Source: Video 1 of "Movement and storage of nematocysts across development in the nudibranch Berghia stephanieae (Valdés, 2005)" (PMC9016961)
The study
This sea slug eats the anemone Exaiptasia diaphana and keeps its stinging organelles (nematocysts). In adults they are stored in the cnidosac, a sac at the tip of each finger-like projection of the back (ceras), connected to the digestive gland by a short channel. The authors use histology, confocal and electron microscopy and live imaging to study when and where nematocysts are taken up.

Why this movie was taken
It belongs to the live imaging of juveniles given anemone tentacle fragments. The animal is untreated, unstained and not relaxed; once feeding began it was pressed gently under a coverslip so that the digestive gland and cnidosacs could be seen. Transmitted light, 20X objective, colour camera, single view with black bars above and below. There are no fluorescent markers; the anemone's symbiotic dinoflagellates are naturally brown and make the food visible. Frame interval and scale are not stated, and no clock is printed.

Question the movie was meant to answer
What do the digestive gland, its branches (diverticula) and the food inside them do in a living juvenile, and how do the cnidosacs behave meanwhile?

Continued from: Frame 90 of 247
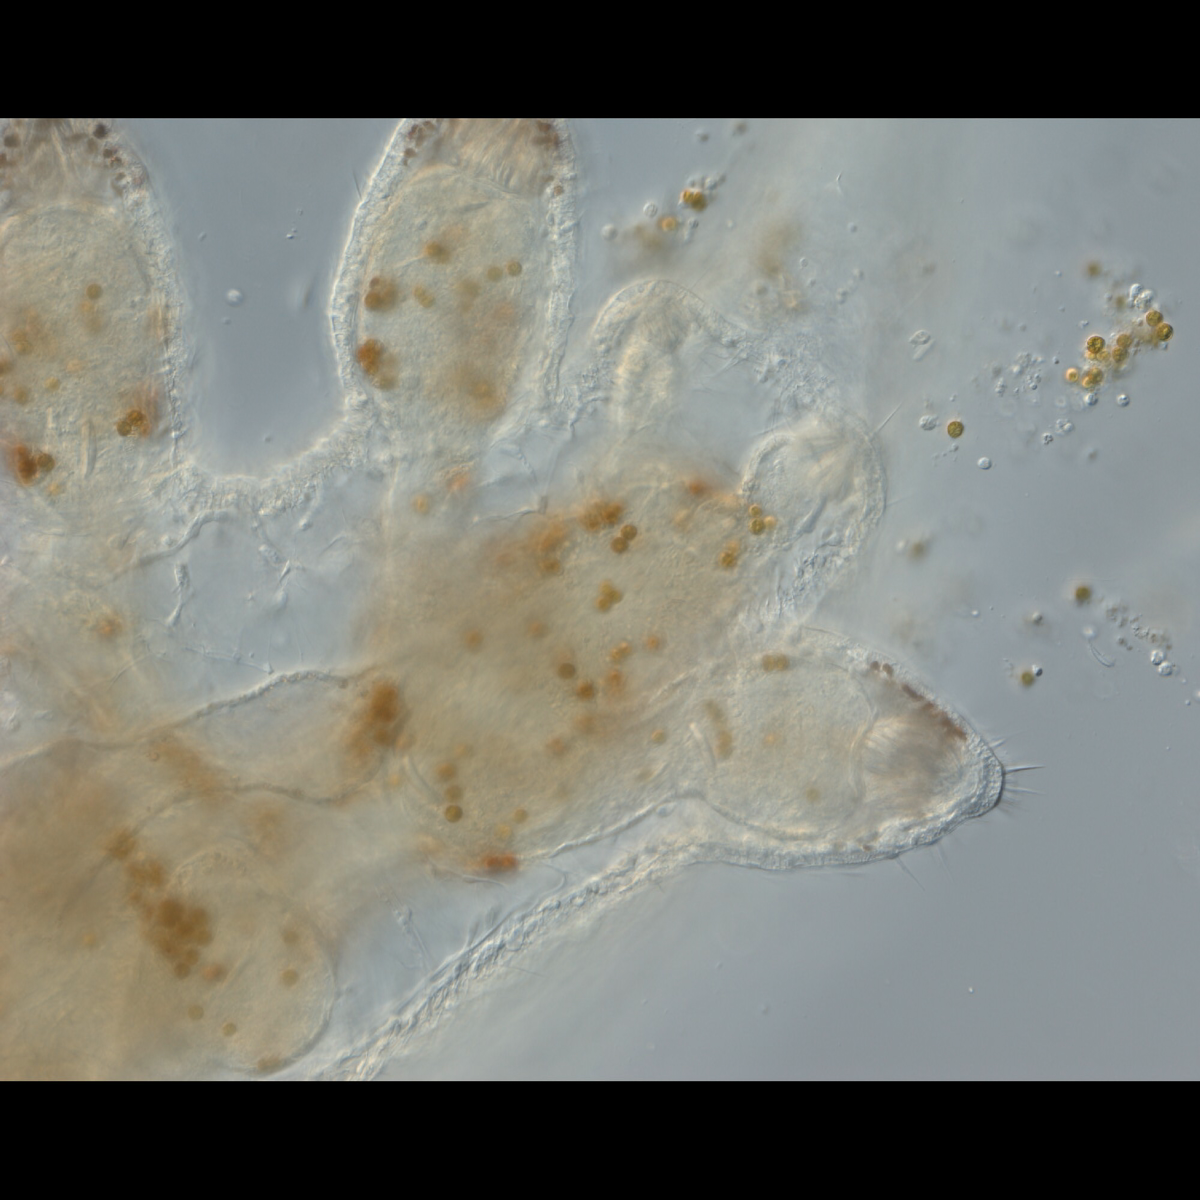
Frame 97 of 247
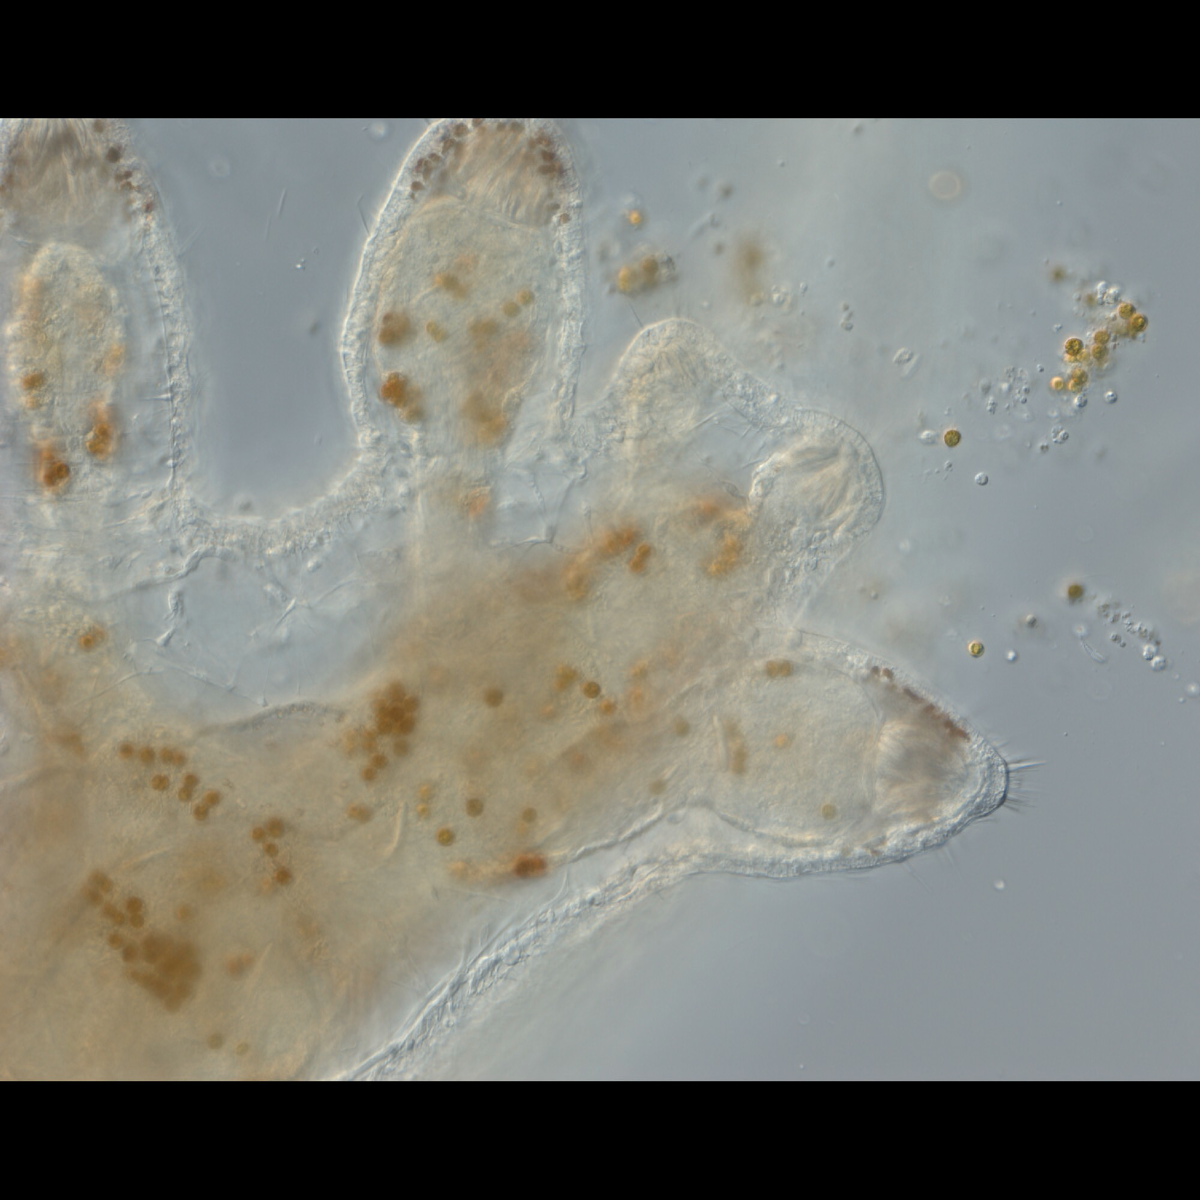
The contraction of the central gland passes outward, toward the smallest cerata, and then relaxes, and the gland refills from its inner part. The waist beside the inner lobe is tightest first; two or three frames later the chamber beneath the cerata reaches its narrowest, about half its width before the stroke. This suggests a wave of muscle shortening travelling along the wall, like peristalsis, but running the opposite way to the first strokes, so the wave has no fixed direction. Within a few frames the inner lobe and waist merge into one broad chamber, and rows of dinoflagellates appear where clear body cavity had been. The outer chamber then re-expands.

During this refill the edge diverticulum collapses quickly from a distended sac to a slender tube, probably draining into the inner gland, while its wall clumps draw together. The neighbouring and lowest diverticula stay swollen, so each branch seems to empty on its own schedule. The smallest pouch, narrow at the start, widens until it nearly fills its ceras, showing that this young branch also connects to the exchange or at least changes volume on its own.

The edge cnidosac keeps its packed contents as its diverticulum pulls away, and no nematocyst transfer is resolved.

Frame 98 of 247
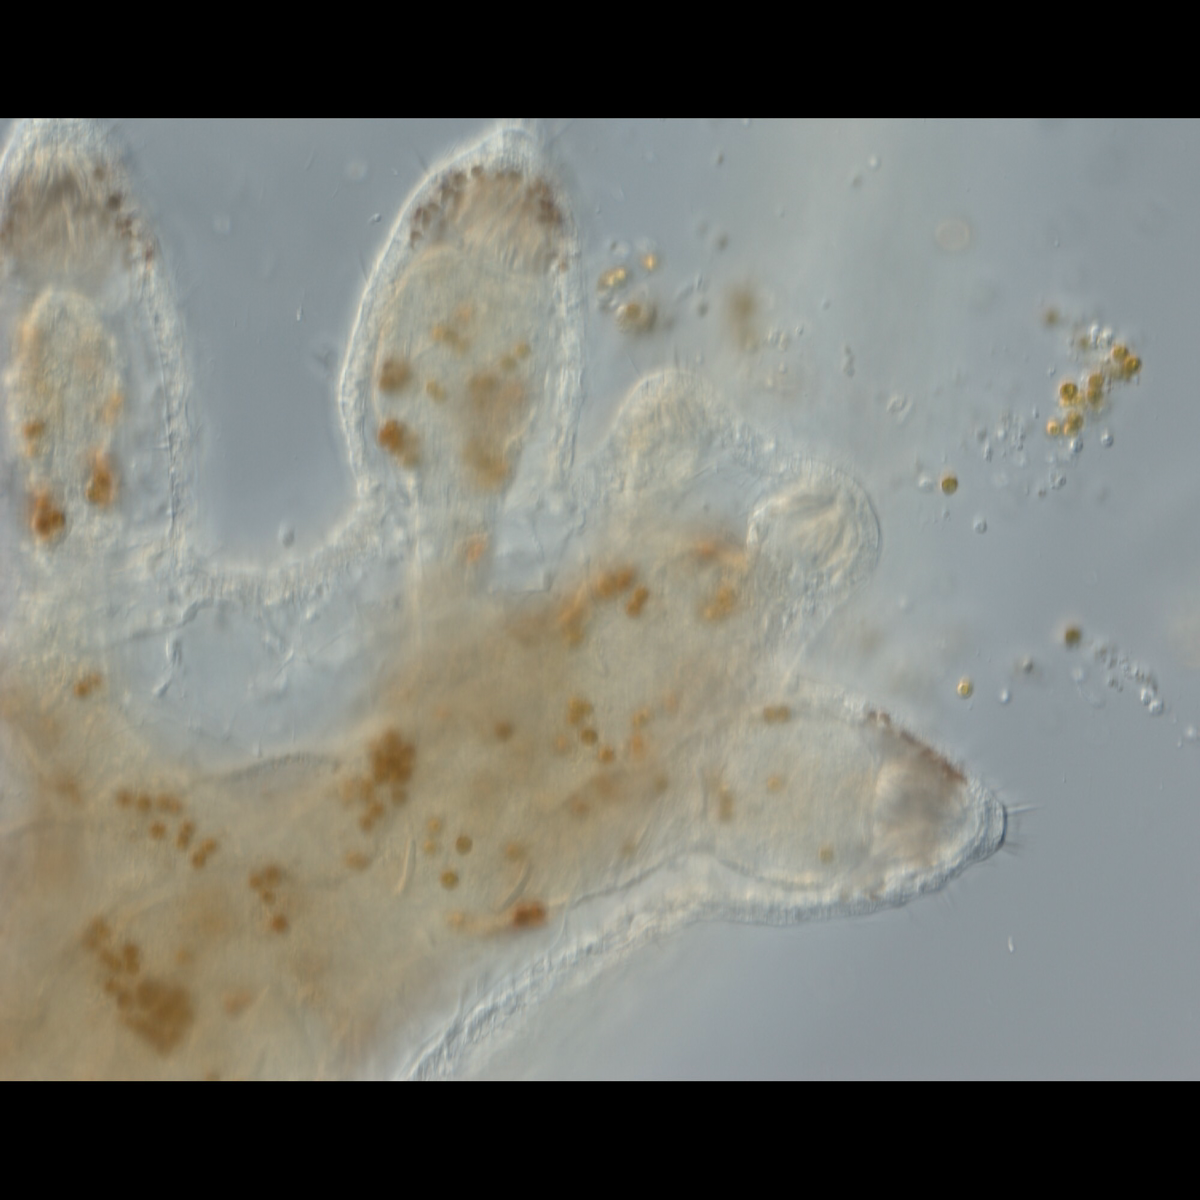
The digestive gland shows no new pumping stroke here. The animal and the loose food debris outside it shift together by nearly the same amount, so this is a move of the field with a slight refocus, not muscle action. Relative to the body, the edge diverticulum stays slender, the neighbouring and lowest ones stay distended, and the central gland stays broad. The branches therefore hold unequal volumes for at least this moment. Only a few dinoflagellates in the central lumen change spacing, probably by gentle drift, while the clumps in the ceras walls keep their places.

The shift brings the neighbouring ceras's tip into view, where pale tissue caps the cnidosac. Small dark granules flank its packed contents; they are darker and smaller than the dinoflagellates and stay outside the gut, so they are probably epidermal pigment rather than food. Thin, slightly curved rods show more clearly in the central gland and may be undigested nematocysts, but none is near a cnidosac entrance.

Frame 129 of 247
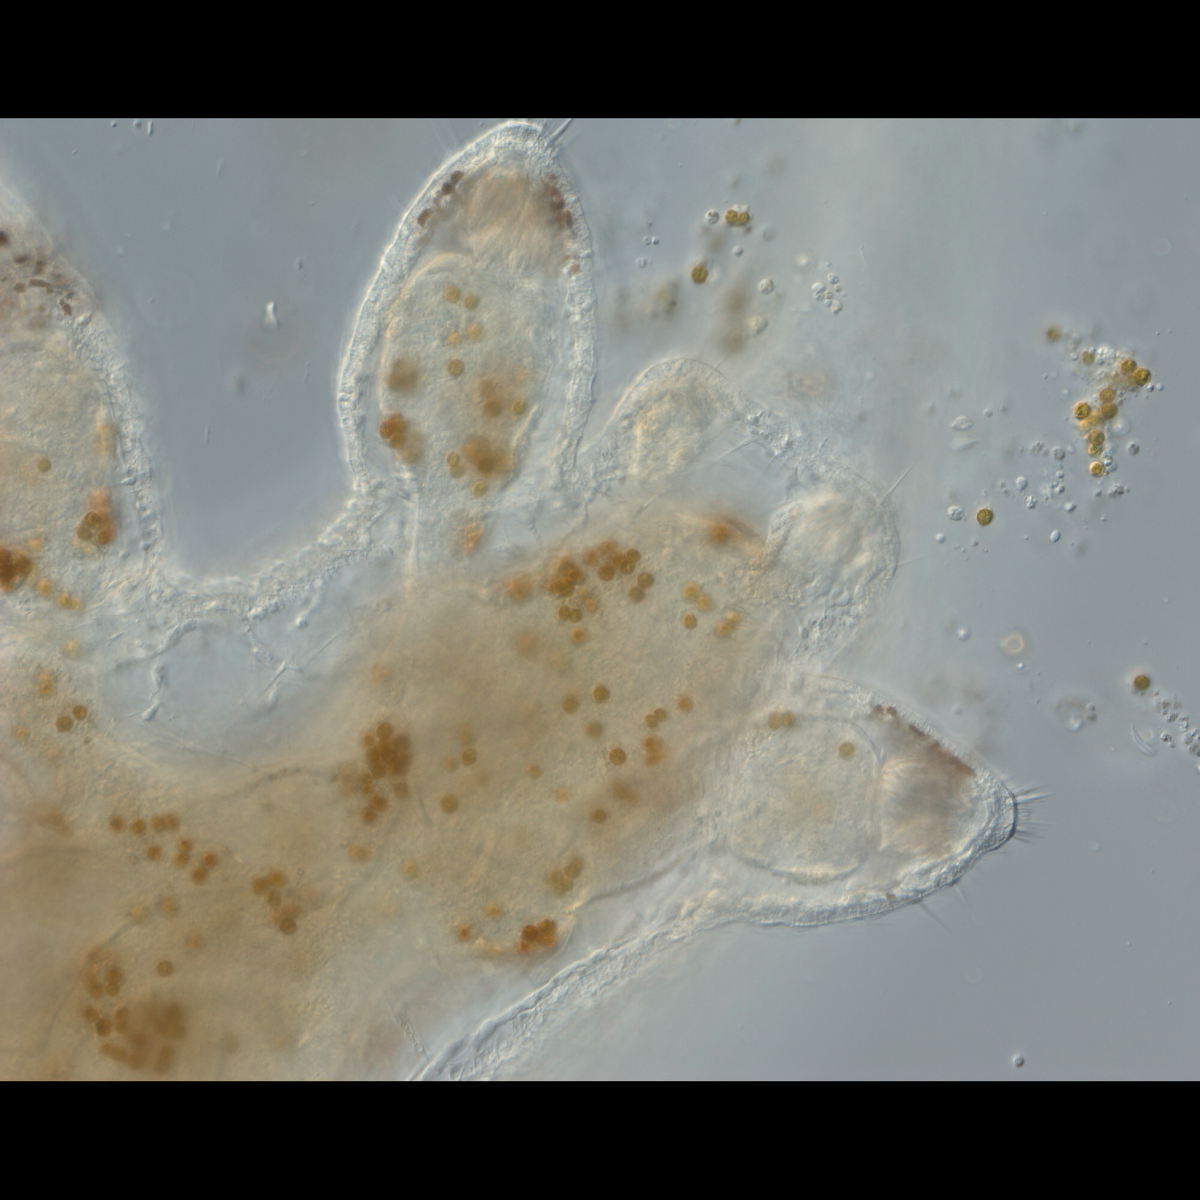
The edge diverticulum refills within about ten frames, then the whole visible gland enters a long distended phase. It swells from a slender tube until it presses against the epidermis and reaches its cnidosac, and its wall clumps are drawn apart again. Mostly pale fluid enters, with thin rods, probably nematocysts, appearing in the lumen midway. A few loose dinoflagellates collect at its base, and later more lie in the gland just below it, so the neck probably remains open.

The neighbouring and lowest diverticula stay swollen. The central chamber beneath the small cerata fills out by roughly a tenth during the first ten frames and then hardly changes width for the rest of the interval. All these parts being full together means the edge branch was not filled by visibly draining them; contents probably came from gland outside the field or focal plane. Sustained relaxation of wall muscle would explain the pause, though compression may help hold the branches open.

The edge ceras finally leans away from its neighbour, carrying its cnidosac largely out of view. The other cnidosacs stay packed, with no resolved transfer.

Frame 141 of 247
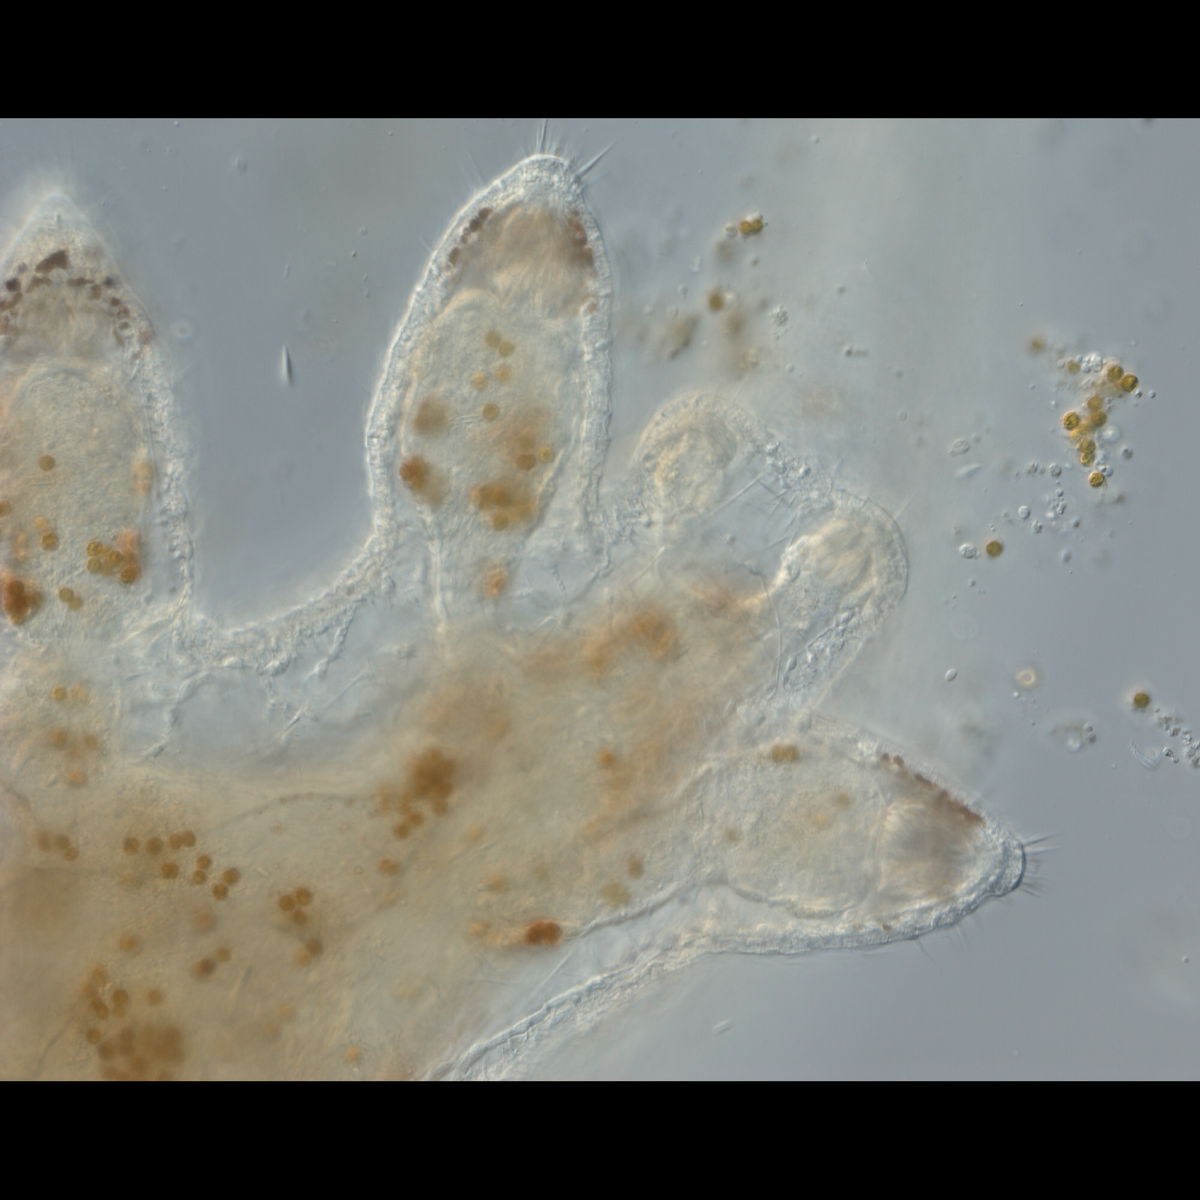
The long distended phase ends as the outer chamber of the central gland, beneath the small cerata, contracts and pushes its contents elsewhere in the gland. Before that, the neighbouring diverticulum stays full while a few loose dinoflagellates slide slowly from its base down the neck, nearly reaching the central gland; others higher in the same lumen hold their places. Since the branch barely narrows, a gentle current confined to its base, from cilia or slight muscle action, could carry them; either way, the neck is open.

In the last couple of frames the outer chamber loses more than a quarter of its width, clear body cavity opens around it, and the inner gland widens, so contents probably shift inward. The loose dinoflagellates leave the lower neck, and cells reappear at the diverticulum's base, so the contraction probably drove at least some back up. Extra dinoflagellates at the base of the edge diverticulum fit the same push, although tilting and refocusing also alter what is visible.

The edge ceras swings back, showing its cnidosac still packed. No cnidosac pumps, and no nematocyst transfer is resolved.

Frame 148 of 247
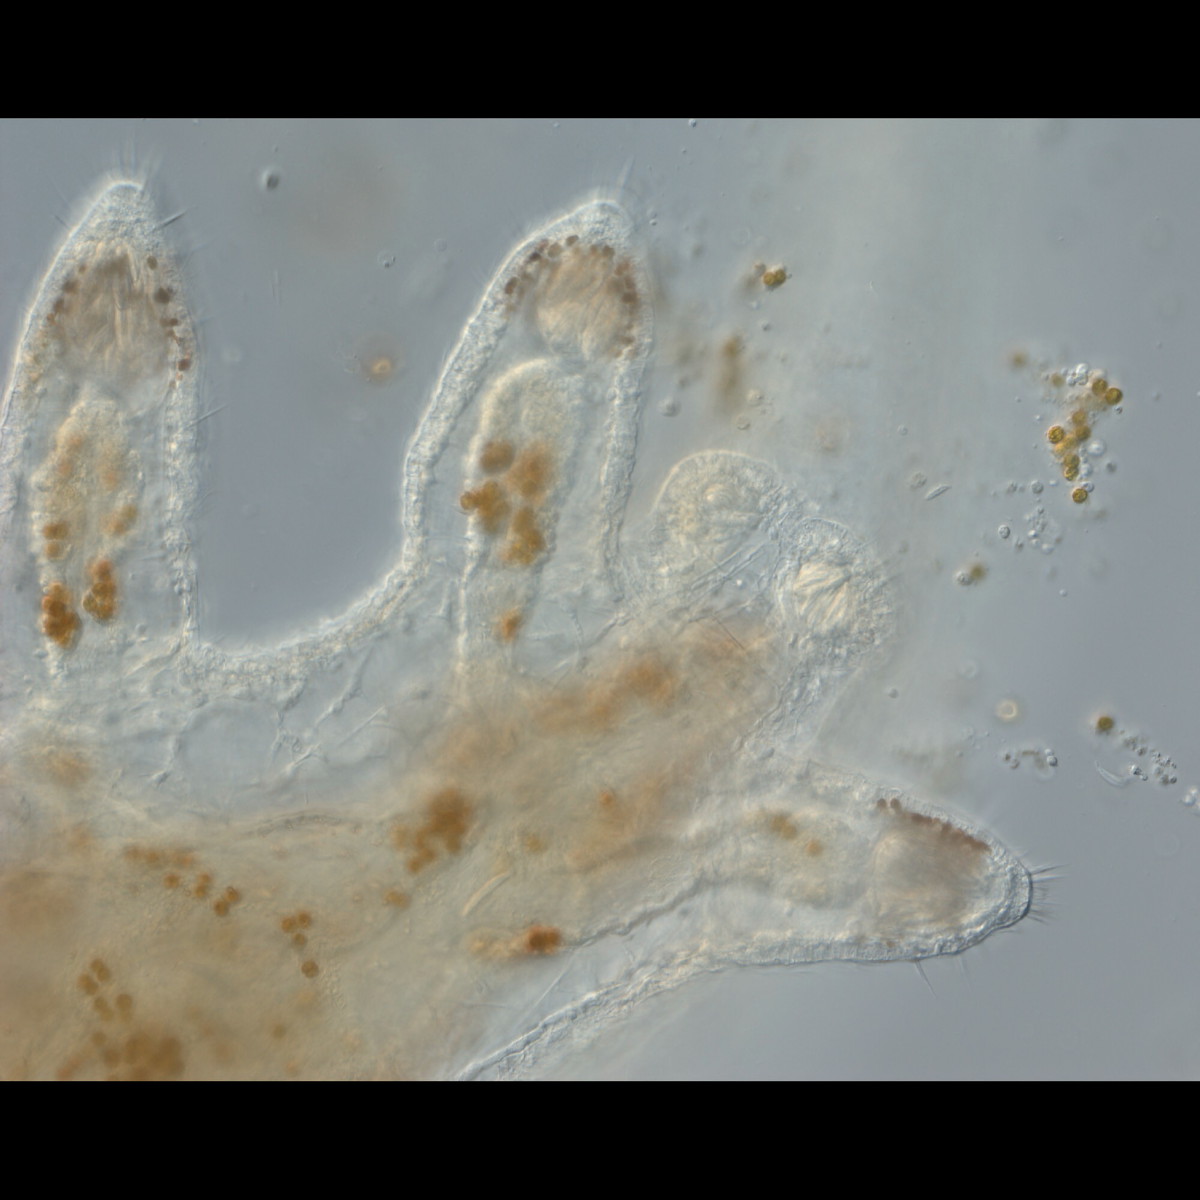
All three larger diverticula now empty while the outer chamber of the central gland stays contracted, ending the distended phase. That chamber first shrinks further, to about half its distended width, and its reddish wall folds; the inner gland, broad at the start and lined with rows of dinoflagellates, narrows too as the interval goes on. Since almost every visible part ends smaller, the contents must mostly pass into gland outside the field or focal plane, probably driven by wall muscle.

The edge branch empties first: its loose dinoflagellates slide toward its base while it is still full, then it collapses to a narrow tube within about two frames and they are gone. Lengthwise smears in its neck mid-collapse are probably contents rushing out. The neighbouring and lowest branches narrow more gradually, and the neighbour loses its loose dinoflagellates. Wall clumps stay behind and bunch together as before.

The cnidosacs keep their contents while the diverticula pull away. Distinct elongated rods show in the edge cnidosac, and a radiating bundle fills the small rounded sac, strengthening the idea that this is a young cnidosac already storing nematocysts. A curved rod in the central gland may be another, still in transit. Pale tissue bridges the edge cnidosac and diverticulum, where the channel should lie, but no transfer is visible.

